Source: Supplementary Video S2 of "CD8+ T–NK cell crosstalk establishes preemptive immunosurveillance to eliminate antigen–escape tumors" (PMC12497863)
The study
The authors transfer tumor-specific CD8⁺ T cells into mice before or after tumor injection, and culture mouse CD8⁺ T cells with NK cells to study how the two cell types affect each other.

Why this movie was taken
It is part of the live imaging of the two cell types together. Purified primary mouse cells were mixed on a fibronectin-coated surface and filmed by laser scanning confocal microscopy (60x oil objective). CD8⁺ T cells carry a red membrane label and NK cells a purple one. The results name the dyes as laurdan (T) and DiD (NK); the methods give DiD (T) and DiO (NK). The NK cells are naïve; whether these T cells are naïve or activated is unsure. Single panel, no printed clock or scale bar; frame interval and scale not stated.

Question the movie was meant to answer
How do the T cells and NK cells behave when near each other, and where is each membrane label found over time?

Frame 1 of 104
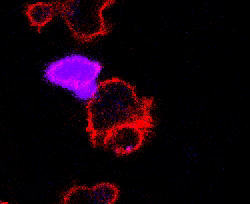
CD8⁺ T cells and an NK cell share a fibronectin-coated surface, which lymphocytes grip through integrins as they crawl and probe their neighbours. In other systems, close lymphocyte contacts let receptors bind ligands on the partner cell, and can lead to signalling, killing or trogocytosis, in which one cell pulls membrane fragments off another (PMC8231098). Two separate membrane labels let this experiment ask how the cells touch and whether either label ends up on the other cell type.

At the start, contact already exists. The NK cell is elongated and presses a blunt protrusion against the shoulder of a large T cell, whose label outlines its surface around a mostly empty interior. A smaller T cell abuts the far side of that large cell, and the strong T-cell label between them probably comes from closely apposed or folded membranes. The NK label fills its cell rather than tracing a rim, suggesting dye in internal membranes or a saturated signal. T-cell label also rings the NK cell's body but is weak in the protrusion, although the NK label looks equally bright there. That argues against simple bleed-through and gives no sign that T-cell membrane is concentrated at the contact. A small NK-label spot sits at the smaller T cell's edge, away from the visible NK cell, perhaps from an earlier transfer or an attached fragment. One frame cannot show its origin, or any direction of exchange.

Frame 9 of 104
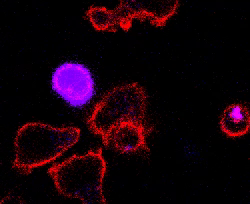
The NK cell releases the large T cell and rounds up, so this contact was brief and, at least in this focal plane, left no visible NK-label patch on the T cell. By frame 4 a gap separates them. A faint fold of the T cell brushes the NK cell again at frames 7–8, then is gone. The NK protrusion slowly shortens, probably as cortical tension overcomes weak adhesion. T-cell label still rings the NK cell's body after separation but barely enters the protrusion that had touched the T cell, so the ring is neither the neighbour's membrane nor a deposit at this contact.

The upper T cell briefly extends a membrane sheet toward the NK cell, then withdraws it, while the large T cell pulls in its side folds. Two T cells arrive from below; the first leads with its broad end and trails a narrow, uropod-like rear containing faint NK-channel signal, perhaps autofluorescent or dye-bearing vesicles. Their polarised shapes fit crawling, but most free cells move in the same direction, so flow probably contributes.

A small, round T-labelled cell enters already carrying bright NK-label clumps, perhaps transferred membrane or debris. It travels straight at nearly its own width per frame without deforming, so it is probably carried by the medium. The spot on the smaller T cell persists, suggesting stable attachment or uptake.

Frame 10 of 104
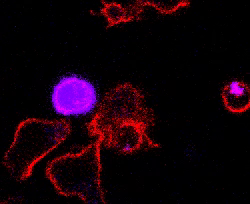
The NK cell finishes rounding up as its last blunt protrusion is absorbed, and it shifts into the space between the large T cell and the T cell passing beside it. A rounded cell with no visible front was probably nudged, carried or pulled by a remaining attachment rather than actively crawling. It nearly meets the T cell's narrow rear and the large T cell's shoulder, but neither gains a clear NK-label patch.

That polarised T cell keeps its broad front ahead while its rear shortens, still holding the faint NK-channel signal. Actin-driven advance with myosin-driven rear contraction would do this, although the shared drift of free cells may carry it too. Its companion stretches a pointed tip onto the large T cell, making a T–T contact. The large T cell's sharp rim becomes a diffuse haze while other cells stay crisp, so it has probably flattened or shifted until the section grazes its membrane.

The small T-labelled cell moves with its NK-label clump, so the clump is attached or internal, not free debris.

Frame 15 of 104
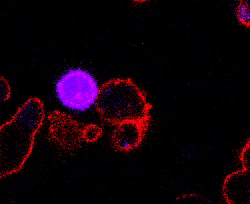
The NK cell re-forms contact with the large T cell and keeps it to the end of the interval, yet stays round and sends out no protrusion, so this looks like passive adhesion rather than active probing. The large T cell recovers a crisp, rounded outline, supporting a reversible change in shape or height behind its earlier haze. No clear NK-label patch appears on it.

The passing T cell's narrow rear brushes the NK cell, then peels away as the cell moves off. The rear's faint NK-channel signal predates this touch, so the touch cannot be its source.

The companion T cell draws its body toward its forward tip, then abruptly gives a hazy disc beside a small ring, probably a grazing section through the cell and one of its protrusions.

The NK cell keeps its T-label rim, and a T-label patch just inside it moves from beside the large T cell toward the NK cell's underside by frame 15. A rounded cell turning in place would move the patch this way, without new uptake. The smaller T cell keeps its spot, while the small T-labelled cell's clump gives way to dimmer, diffuse signal, perhaps through refocusing.

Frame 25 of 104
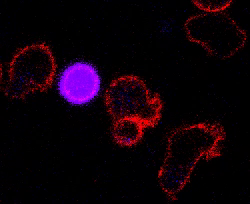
The companion T cell probes the NK cell, then lets it go. Its hazy disc resolves into a full cell whose ruffled front moulds around the round NK cell by frame 17, supporting the grazing-section reading. Over the next frames it slides around the NK cell's flank, its contact narrows, and by frame 25 a gap has opened. It was probably scanning by integrin adhesion and actin-driven protrusion, without forming a lasting synapse. The NK cell neither spreads nor visibly gets damaged, and only intermittently meets the large T cell.

No clear NK-label patch remains on the departing T cell. Its faint NK-channel signal lies in the narrow rear, opposite the initial contact. A newly arriving T cell shows the same rear signal, favouring autofluorescent organelles or general dye uptake over transfer from this NK cell.

The NK cell's inner T-label patch keeps moving, from its underside to the side facing away from the large T cell by frame 23, then fades into a thin ring. It turns in the same sense as the companion slides, so the T cell may be rolling the NK cell. The large T cell ruffles at its far side, while its smaller partner stays attached with its spot.

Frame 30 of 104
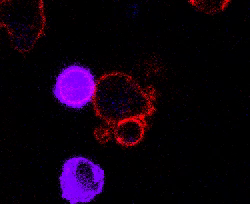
A second NK cell moves in from below, and it tests the T-label ring on the first. Its NK label is just as intense but stops at a dark interior, probably the nucleus, and it shows no clear T-label rim. Simple bleed-through from the NK dye is therefore less likely; the first cell's ring could be acquired T-cell membrane or dye picked up before filming. The newcomer's irregular outline would fit crawling, but its steady path runs the same way as most passing T cells, so it may partly be carried.

The large T cell closes its gap and moulds its edge to the first NK cell by about frame 28, holding that contact without a visible NK-label patch. On its far side, a ruffle briefly bridges to a passing T cell at frame 27. That T cell then squeezes into an hourglass, its faintly labelled rear behind, and fades to haze as it probably leaves the section.

A faint haze beside the smaller T cell resolves into a small T-labelled ring, perhaps a bleb or protrusion. Its NK-label spot dims, possibly through refocusing.

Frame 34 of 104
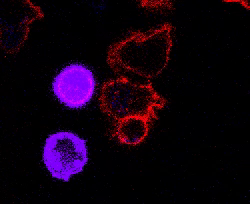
The large T cell lets go of the first NK cell again. Their shared edge narrows through frame 33 and is a clear gap by frame 34, so this is another reversible contact. The NK cell stays round with its T-label ring unchanged, and the T cell keeps no obvious NK-label patch. The T cell's surface turns ragged as it pulls back and ruffles on its far side, probably through active actin remodelling.

A T cell rises into the section from the haze beside it, and a curled fold bridges the pair at frame 33 before they largely separate. It lacks the faint NK-channel signal of the earlier passing cell, so it may not be the same one.

The second NK cell advances toward the first at roughly a fifth of its width per frame, trailing a small, pointed rear. The rear resembles a uropod, but the steady path leaves crawling and drift both possible. It still shows no T-label rim. The small ring beside the smaller T cell collapses into a fold continuous with the large T cell's edge, so it was probably that cell's protrusion. The smaller cell's NK-label spot persists.

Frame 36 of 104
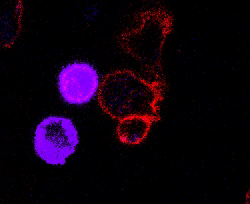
The large T cell and the first NK cell meet again, only two frames after separating, which fits repeated, weak adhesion rather than a stable synapse. The T cell's ragged edge smooths and bulges toward the NK cell as the gap narrows, and the NK cell shifts slightly toward it, so both contribute. The contact at frame 36 is a narrow touch, with no NK-label patch on the T cell. The NK cell remains round; its T-label ring looks patchier, a change too small to show uptake.

The second NK cell keeps advancing with its rear knob shortened and blunt, perhaps retracting, and still lacks a T-label rim. It nears the first NK cell but heads to one side of it along its earlier line, so nothing shows it steering toward or away.

The upper T cell pulls away while a faint membrane strand stretches back to the large T cell's ruffled side, perhaps a residual adhesion or a trailing rear. On the smaller T cell, a second patch brightens beside the persistent NK-label spot; it is rich in T-label with some NK label, possibly a local membrane fold.

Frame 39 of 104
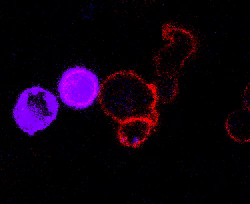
The second NK cell comes up beside the first and within a hair of it from frame 38, but no broad contact forms. Its dark, probable nucleus sits in the front half and a pointed rear trails, a polarity like that of a crawling lymphocyte, though drift could still carry it. It still carries no clear T-label rim.

The first NK cell, passive and round, holds its narrow contact with the large T cell. Its T-label rim runs all round, and a patch just inside it lies on the side away from that contact, which gives no sign of fresh local transfer from this T cell. The T cell gains no NK-label patch.

The upper T cell's strand resolves into its own trailing rear, joined through a waist to a front that curls into a hook by frame 39. Faint NK-channel signal appears in that rear, so its apparent absence earlier is weak evidence that this is a different cell. The large T cell's adjacent ruffles flatten. The smaller T cell's NK-label spot now appears just inside its membrane, perhaps internalised.

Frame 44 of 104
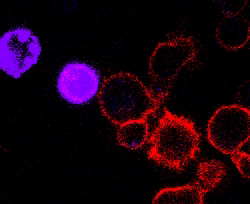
The second NK cell passes the first without engaging it: the gap widens steadily from frame 40, and the departing cell carries no T-label rim. It keeps its shape and trailing point and covers nearly a third of its width per frame, while separate T cells travel in roughly the same direction. Drift or flow of weakly attached cells may therefore explain much of this movement.

The first NK cell and its T-cell neighbours stay put, apparently better anchored. That NK cell keeps its narrow contact with the large T cell and a T-label ring with an off-centre inner patch, but the T cell gains no NK-label patch.

Several brightly labelled T cells arrive. The leading one has a ragged, ruffled edge and slows as it meets the smaller T cell, making a new T–T contact. The upper T cell unfolds its hooked front while its narrowing rear stays linked to the large T cell's flank, probably by adhesion. The smaller T cell retains its NK-label spot.

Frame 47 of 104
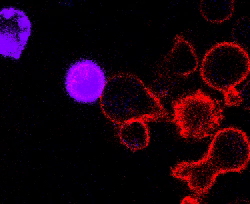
The newly arrived T cells keep moving, and their contacts prove short-lived. The ruffled T cell peels off the smaller T cell, with a gap by frame 46, while the large T cell's flank is drawn into a point toward it, as if a residual adhesion were pulling. Below it, a hazy disc becomes the rounded front of another T cell. That front enlarges as the body behind narrows to a waist with a lobed rear, probably as contraction drives cytoplasm forward. Such remodelling cannot be drift alone. A third, smooth-fronted T cell carries a ragged knob behind it, probably its uropod.

The first NK cell stays round but shifts against the large T cell, whose edge now follows its curve, broadening the contact. T-label on the NK cell is patchy and strongest away from this interface, and no NK-label patch appears on the T cell, so neither suggests fresh transfer here. The second NK cell departs without a T-label rim. The smaller T cell's NK-label spot fades to faint specks, perhaps through dispersal or refocusing.

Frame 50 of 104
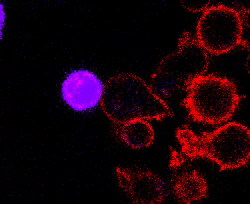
The T cell with the lobed rear finishes a contraction cycle. Its hollow rear lobe stays broad through frame 49, then by frame 50 collapses into a dense, folded knob behind a wide, rounded body, as expected when myosin squeezes cytoplasm forward and leaves excess membrane behind. A bright membrane piece at the rear tip ends up nearly detached. It could be a shed uropod fragment or a protrusion of the T cell arriving below.

The ruffled T cell moves away from the large T cell and its thick rim resolves into a cleaner ring, through rounding or a more equatorial section. The large T cell keeps its point despite the gap, so continued pulling is not needed to maintain it. The upper T cell broadens as its smooth-fronted neighbour slides against it.

The first NK cell slips slightly along the large T cell without losing contact. Its T-label remains patchy, and the T cell shows only faint NK-channel specks inside, similar to before, not a transferred patch. A T cell newly arriving from below also has such specks, again arguing against this contact as their source.

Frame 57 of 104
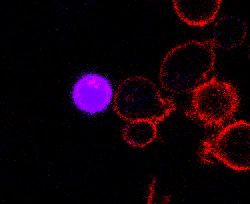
The first NK cell and the large T cell separate again, with a gap opening at frame 56 after a contact held since about frame 36. The T cell rounds up as its point collapses into a ragged fold, probably because cortical tension outcompetes weak adhesion. No NK-label patch stays on it, and its faint internal specks are unchanged. The NK cell's inner T-label patch keeps moving around the cell, about a quarter-turn from its frame 36–39 position by frame 57. The NK cell is probably turning as one body, with the patch as a stable mark of acquired or internalised dye rather than fresh transfer, though the patch's origin remains unseen.

The lobed T cell's rear folds spread against the ruffled T cell at frame 52, then thin and shrink to a small knob, probably through retraction. The nearly detached piece rejoins these folds by frame 52, so a shed fragment now looks less likely. The ruffled T cell's ring shrinks and fills in, perhaps from a section nearer its cap.

The upper T cell loses its strand to the departing smooth-fronted cell, then touches a dim newcomer and rounds into an oval.

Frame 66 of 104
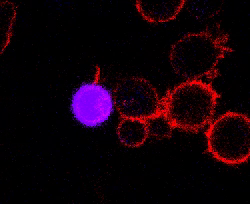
The first NK cell gains a T-labelled strand on its free upper side, the clearest sign yet of T-cell membrane reaching it beyond its own rim. Faint haze between the NK cell and the large T cell gathers into a ragged tuft by frame 65 and a thin upright thread by frame 66. The thread lacks obvious NK label, so it may be a T-cell protrusion or tether entering the section rather than NK membrane; its other end is unseen, so transfer is not shown. The two cells touched again by frame 59 and stay nearly apposed. The NK cell's inner T-label patch travels on round to the side facing the T cell, growing more diffuse on the way. It moves steadily, whether or not the cells touch, so continued turning of the NK cell explains it better than uptake at this contact.

The ruffled T cell becomes a solid haze at frame 61, then regains its ring while joining the large T cell through dense folds. This supports a passing cap section, probably from vertical movement. The lobed T cell absorbs its rear knob and rounds up, as retraction completes, while the upper T cell ruffles outward.

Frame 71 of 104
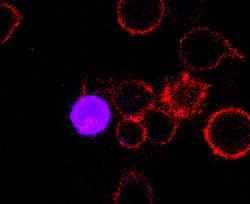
The T-labelled thread on the first NK cell proves short-lived, so it was a mobile protrusion or tether rather than membrane the NK cell had stably acquired. It is gone by frame 67, and a fainter strand appears at frame 71, now with T-label haze reaching toward the large T cell's upper edge. That T cell may therefore be extending a thin sheet or tether that moves in and out of the section, though no continuous link is visible. Meanwhile the NK cell shifts away from it and the gap widens. The NK cell's inner T-label patch moves from the side facing the large T cell to its free underside, continuing the same turn, which favours rotation over fresh uptake.

The ruffled T cell fills in with label and detaches from the large T cell, probably as the section nears its cap, while a neighbour resolves into a full ring. The upper T cell gathers its ruffles into a pointed tail. The smaller T cell's NK-label spot is distinct again, so its earlier fading was probably refocusing.

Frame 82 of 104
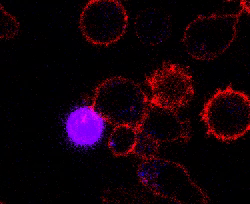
The large T cell reaches onto the first NK cell, and a broad contact follows. The thin strand on the NK cell is replaced by a T-labelled loop by frame 73, continuous with haze from the T cell. The loop becomes a pointed fold at frames 76–77 and shrinks at frame 78. At frame 79 the T cell's rounded outline fills that space, and its edge then lies along the NK cell's shoulder. This supports the earlier strands being this T cell's protrusions, probably actin-driven. Whether they drew its body forward is less clear: its outline widens by about half in that single frame, just as the ruffled T cell goes from haze to a ring, so part of the advance is probably these cells shifting within the section.

The NK cell stays round and sends out no protrusion. Its inner T-label patch swings steadily around the cell toward the contact, beginning before the broad contact forms, and by about frame 76 has completed a full turn since frames 37–39. That again favours rotation over fresh uptake. No clear NK-label patch appears on the T cell.

A T cell below now abuts the cluster with NK-channel specks in its near end, though it has not visibly touched this NK cell. The smaller T cell keeps its spot.

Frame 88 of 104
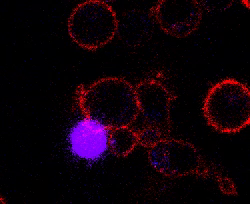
The large T cell throws out a new membrane fold where it grips the first NK cell, then gathers it back along its own flank. A thin strand rises from the junction at frame 85, forks at frame 86 and thickens by frame 87. By frame 88 it lies against the T cell, while the NK cell has slipped toward the T cell's underside without letting go. This looks like actin-driven ruffling on a mobile adhesion, and most of that membrane visibly stays with the T cell. The NK cell's inner T-label patch, which had been circling, now stays by the interface, so the broad grip may have stopped it turning. T-label spreads along that interface while the rim elsewhere weakens and the NK cell's outline softens, so overlapping membranes and a shift in focus could explain the change without transfer.

The NK cell ends almost touching the smaller T cell's NK-label spot, which long predates this approach, so this encounter did not create it.

The ruffled T cell fades from the section as its neighbour elongates upward. The lower T cell rounds its body and draws out a knobbed tail, probably a uropod. Its NK-channel specks sit at the opposite end, so such signal is not always at the rear, as earlier cells suggested.

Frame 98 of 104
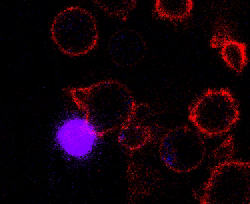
The large T cell builds a lobe beside its grip on the first NK cell while keeping hold of it. The fold gathered along its flank spreads into ragged spikes by frame 91, bunches into a dense tuft, opens into a hollow lobe by frame 95, and sharpens into a triangular fold by frame 98. It stays continuous with the T cell, so this is probably actin-driven ruffling, not membrane being handed over. At the contact, a short T-labelled neck at frames 93–96 gives way to close apposition. The NK cell's T-label rim fades until label shows mostly along this edge. Its outline blurs over the same frames, with NK-label haze around it, so it has probably moved partly out of the section, leaving the neighbour's overlapping membrane most visible. The T cell still has no clear NK-label patch.

The NK cell draws away from the smaller T cell, which keeps its NK-label spot across the widening gap, so the spot belongs to the T cell.

The lower T cell loses its knobbed tail and becomes round by frame 95, probably by retraction, though part of the tail may have left the section. Its NK-channel specks stay on the same side throughout.

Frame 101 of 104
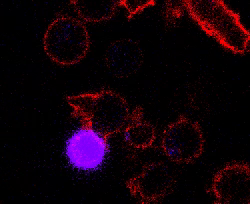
The large T cell tightens its hold on the first NK cell by turning the base of its lobe into a thick neck. The lobe blurs at frame 99 and reopens as a hollow pocket at frame 100. A narrow stalk running down to the NK cell then widens by frame 101, while a second T-cell edge curves along the NK cell's shoulder. Two attachment sites in one section suggest an uneven, remodelling adhesion, probably actin-driven, that stays engaged as the NK cell slides beneath the T cell.

The NK cell remains round and extends nothing. Its outline sharpens as it returns to the section, and its T-label again traces much of the rim, including the free side. The recent concentration at the contact was therefore probably defocus and overlap, not local uptake. The T cell still gains no clear NK-label patch, and the smaller T cell keeps its spot.

The bright, round T cell nearby collapses to haze and vanishes, probably by leaving the section. A strongly labelled, elongated T cell appears at the upper edge; whether it is the small angular cell seen there before is unclear.

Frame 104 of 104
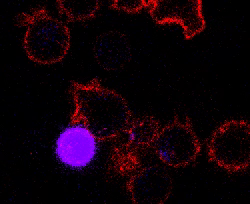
The large T cell draws its lobe into its main body while keeping hold of the first NK cell. The lobe's thick neck thins to a stalk at frame 102. By frames 103–104 the pocket and body share one interior, with a straight T-cell edge running down to a splayed foot on the NK cell. Cytoplasm has probably flowed into the lobe as cortical actin remodelled, with adhesion anchoring the foot. The NK cell stays round; its T-label leaves the contact edge and shows mainly on the free side, again favouring rotation or overlap over local uptake. A tiny speck carrying both labels appears inside the T cell at frame 104, but comparably faint double-labelled specks were there before, for example at frames 60 and 80, so it is no evidence of a new transfer.

The strongly labelled T cell shortens, broadens and notches its edge, suggesting active contraction. T-label haze thickens beside the smaller T cell, perhaps a protrusion or cell cap entering the section; that cell keeps its NK-label spot.

Overall, T cells did most of the visible probing, while the origin of the NK cell's T-label, present from the start, remains unseen.

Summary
CD8⁺ T cells and NK cells meet through reversible adhesions, probably integrin-based, while T-cell protrusions, probably actin-driven, do most of the visible probing. The first NK cell touches the large T cell at frame 1, detaches by frame 4, rounds up by frame 10 and never visibly polarises again. A companion T cell moulds around it at frame 17 and leaves by frame 25. The large T cell re-engages it repeatedly, at about frames 12–16, 28–33 and 36–55, and briefly by frame 59. A second NK cell passes at frames 27–50 without broad contact, in the same direction as most free T cells, so probably partly by drift. T-label strands and folds appear on the first NK cell at frames 65–78, and a broad contact with the large T cell follows at frame 79. That contact lasts to frame 104 while the T cell's membrane folds, forms a lobe and refills it. The round NK cell also appears to turn: a T-label patch inside it travels a full circle between about frames 38 and 76, then stays near the broad contact. No killing is visible. Several changes in haze and outline probably reflect cells crossing the optical section.

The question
The movie answers the behaviour part clearly for these few cells: contact is repeated and reversible, and T-cell protrusions help re-establish it (frames 4, 17–36, 56, 65–104). It answers the label part only partly. The first NK cell carries T-label from frame 1, as a rim that spares its contacting protrusion and later as a circling inner patch. The average signal falls by about a third by frame 56 rather than building up. The second NK cell shows no clear T-label rim (frames 30–47), nor do the NK cells checked in frames 1–64 of the companion movie. This fits earlier uptake of T-cell membrane by one NK cell, as NK cells do by trogocytosis at synapses elsewhere (PMC8231098), but does not prove it. No transfer event is visible. The apparent gathering of T-label at the contact around frames 88–98 coincides with the NK cell blurring, and the rim returns by frame 101. The large T cell gains no clear NK-label patch, and the two-label speck at frame 104 resembles earlier ones. Dye leakage and overlapping membranes remain possible: a related lipophilic dye moves between cells and persists in dead ones (PMC10353338). Simple bleed-through is unlikely to explain the rim.

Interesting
First, the two NK cells differ: one is round and labelled throughout, the other polarised with a dark, probable nucleus. An NK cell in the companion movie extends long protrusions, so the passive round cell may be unrepresentative. It could be quiescent, altered by contact or damaged, and a damaged cell might take up dye without trogocytosis. I am confident of the difference, but not its cause. A viability dye, a nuclear stain and z-stacks would help, as would filming NK cells alone.

Second, the smaller T cell holds an NK-label spot from frame 1, though it fades at times. It could be acquired NK membrane or a dye particle. Small T cells in the companion movie also carry such spots, some already at its first frame, so this may be a recurring cell state. I am fairly sure the spot belongs to that cell, but unsure what it is. An NK surface-protein marker, dye-swap and separated-cell controls would test this.

Third, the large T cell's later contact is broader and follows strands on the NK cell, and the NK cell's turning seems to stop there. The strands could act as tethers that help adhesion mature. I am only weakly confident that they lead the body, because the T cell's outline jumps in size at frame 79 as its neighbour also changes focus. Volumetric imaging with an actin reporter, integrin blockade and calcium imaging could separate adhesion from signalling.

